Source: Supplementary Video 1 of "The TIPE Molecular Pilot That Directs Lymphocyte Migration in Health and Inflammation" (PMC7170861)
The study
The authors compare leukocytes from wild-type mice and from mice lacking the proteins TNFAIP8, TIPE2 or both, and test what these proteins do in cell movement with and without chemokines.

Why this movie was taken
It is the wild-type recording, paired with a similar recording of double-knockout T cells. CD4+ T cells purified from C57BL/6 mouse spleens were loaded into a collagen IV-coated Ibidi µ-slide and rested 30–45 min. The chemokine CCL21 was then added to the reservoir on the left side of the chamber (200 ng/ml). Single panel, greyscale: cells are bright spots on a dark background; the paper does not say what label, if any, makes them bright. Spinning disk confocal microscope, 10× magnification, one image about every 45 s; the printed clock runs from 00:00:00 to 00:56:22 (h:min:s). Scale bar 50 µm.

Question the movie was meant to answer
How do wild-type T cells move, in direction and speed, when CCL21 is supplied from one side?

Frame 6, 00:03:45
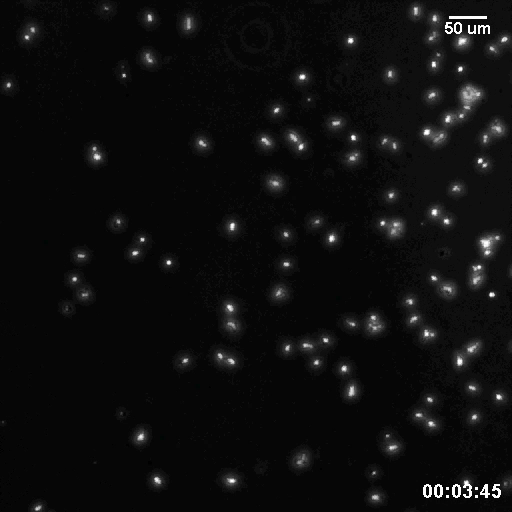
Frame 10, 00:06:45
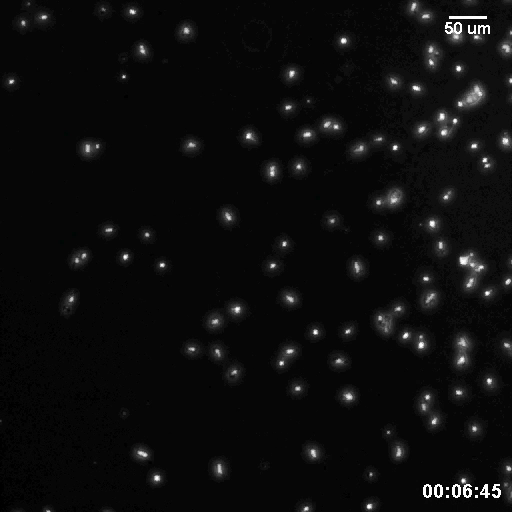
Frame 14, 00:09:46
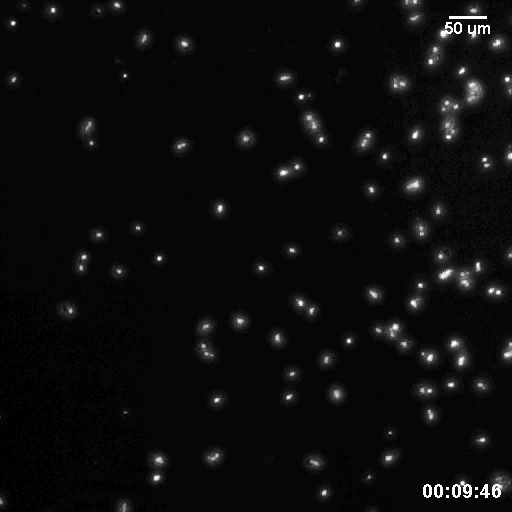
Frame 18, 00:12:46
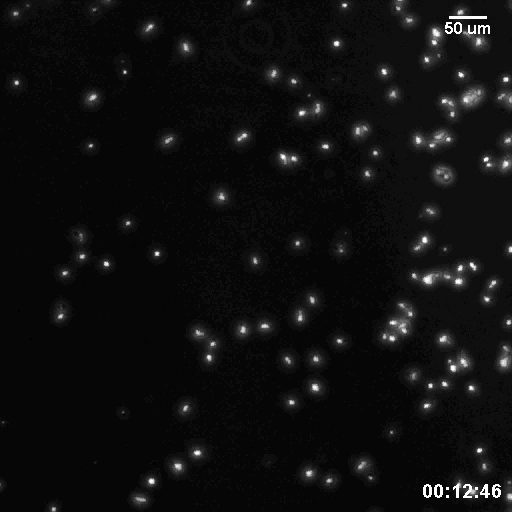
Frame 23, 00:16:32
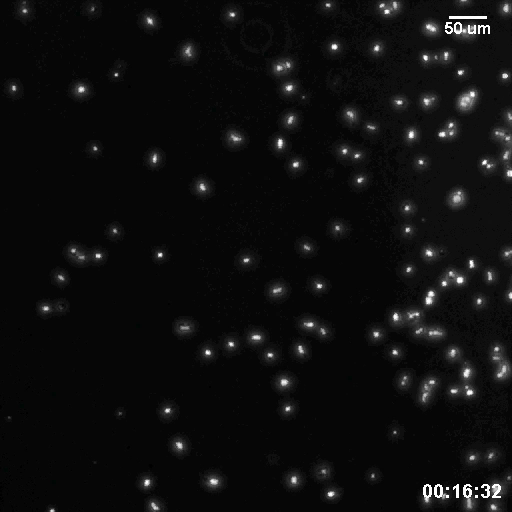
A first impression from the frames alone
One T-cell cluster seems to last almost the whole movie, waits about 13 min or more, then travels toward CCL21 faster than the average cell. The notes call clustering largely reversible. Across the contact sheets, though, a large mottled cluster can be followed at nearly every sampled time. It holds place until about frame 22-23, then shifts about 160 µm toward the source by frame 69 (rough reading, 4-5 µm/min net). It then moves back about 30 µm and partly recovers. The population's net approach is about 1.6 µm/min. The cluster gains and loses cells but keeps a recognisable core. One reading is collective gradient sensing: a wider body samples a larger CCL21 difference, and other work reports that lymphocyte clusters can follow chemokine better than single cells. A large motile cell dragging neighbours, or one cluster replacing another between sampled frames, could look the same. The late start also suggests a local switch from anchored to mobile.

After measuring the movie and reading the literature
A lasting T-cell clump drifts toward chemokine
One clump about as bright as four to six T cells (1 of about 100 dense-object tracks in this movie) holds together for almost the whole 56 minutes, stays put for about 13 minutes and then drifts toward the chemokine, but about one in five long-tracked single cells gets closer as fast, and no better gradient sensing is shown.

What is seen. One mottled clump on the crowded side can be followed through every frame from 4 to 76, and two trackers agree. It is the only one of 100 dense-object tracks at that threshold to last the movie. It is about as bright as four to six cells. The stage does not drift. The clump gains 5 µm in 13.5 minutes, then 61 µm toward CCL21 in under seven, continues more slowly, falls back 25 µm near frame 70 and finishes 168 µm closer: 3.1 µm/min, against 1.65 for all cells. The reader's observation stands.

What is not shown. The tests needed for collective gradient sensing are labelled members, many clumps, no CCL21 and a density-matched control; none can be run on these files. The one that can, comparison with single cells at the same speed, came out against the claim. Dense objects do approach faster than single tracks matched for place and duration at four of five thresholds (for example 3.9 versus 1.5 µm/min, n=8, P=0.01), and the excess grows with density. That speaks against a purely ordinary reading and I report it first. But these objects also travel faster, and with path speed matched the excess is not significant at any threshold (P 0.11-0.59). The numbers are small, so a modest advantage is not excluded.

For the focal clump itself, 14 of 65 long single tracks outside it approach faster, and its forward index, 0.43, is well inside the spread of speed-matched cells (0.27, s.d. 0.39). Its departure at frame 22 has no counterpart in the neighbours or field. A pause and an equally fast burst in one track is uncommon, 1 of 90, but the clump was selected for showing it. What held it, and what released it, are untested.

Identity is also untested. The textured interior could be a large cell carrying T cells; similar texture arises briefly where ordinary cells touch, which favours a contact effect without proving it.

The knockout movie has fewer cells and few dense objects, the longest lasting 16 frames; its clumps show no net approach. Density could explain this.

The source paper analyses single cells only. The nearest study opened shows B-cell clusters on collagen IV outperforming single cells toward CCL19. A T-cell counterpart is plausible; this movie gives one long-lived example and no demonstrated advantage.

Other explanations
1. Collective chemotaxis (contact improves gradient climbing). For: the unmatched excess above, its rise with object density, and precedent in B cells. Against: not significant after speed matching at any of five thresholds; crowded single tracks (n=74) 2.31±0.44 versus isolated (n=375) 1.64±0.18 µm/min, not clear of noise. A plain speed increase inside clumps would give the same pattern. About 20%.
2. A large spread contaminant cell, for example a CCR7-bearing dendritic cell, carrying T cells. For: broad dim textured interior with bright cells at its edges (frames 20, 51, 60, 64). Against: similar mottling appears and disappears in one to four frames where two or three ordinary cells touch (2 examples); light equals only 4-6 cells. No marker, so not excluded. About 10%; it could also be combined with 1.
3. Successive unrelated clusters. Excluded by viewing every frame.
4. Stage drift. Excluded.
5. Centroid steps from cells joining at one side. Contribute in single steps (near frame 27 and 69-72), but the body itself moves about 125 px.

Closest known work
Nearest, PMC5895587 (opened): B lymphocytes in Ibidi chambers on collagen IV form clusters that go further toward CCL19 than isolated cells, but not on fibronectin. Same: collagen IV, CCR7 ligand, slide type, lymphocyte clusters. Differs: B cells, CCL19, and hundreds of values per group. What is left as new here is only that a mouse CD4 T-cell clump can persist and move in CCL21; an advantage over single cells is not shown. It cites Malet-Engra 2015 for malignant lymphocyte clusters and says B and T lymphocyte clusters have collective chemotactic properties; I did not open that paper.
PMC4930173 (opened in part): theory of cluster chemotaxis, citing the lymphocyte work.
PMC10562802 (opened by keyword): naive T cells follow CCL21 singly; no cluster passage found.
PMC6143661 (abstract only): LFA-1/ICAM-1-dependent activated T-cell aggregates in tumours, not gradient climbing.

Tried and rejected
Threshold masks joined the core to chains of neighbours, so a smoothed-peak tracker was used. My first linker dropped tracks at frames with no detections; the strict-threshold lifetimes in a check and the missing knockout rows are superseded by a check. A local onset at frame 22 was sought and not found. The crowding test gave a weak, non-significant rise. A first comparison suggested that objects' intervals all included the single-cell mean; the better matched test shows an unmatched excess, now reported. Member counting within the core was unreliable: 32 track fragments, most 17 frames or fewer. Single-cell tracks in crowds contain identity swaps, which add noise to every comparison.

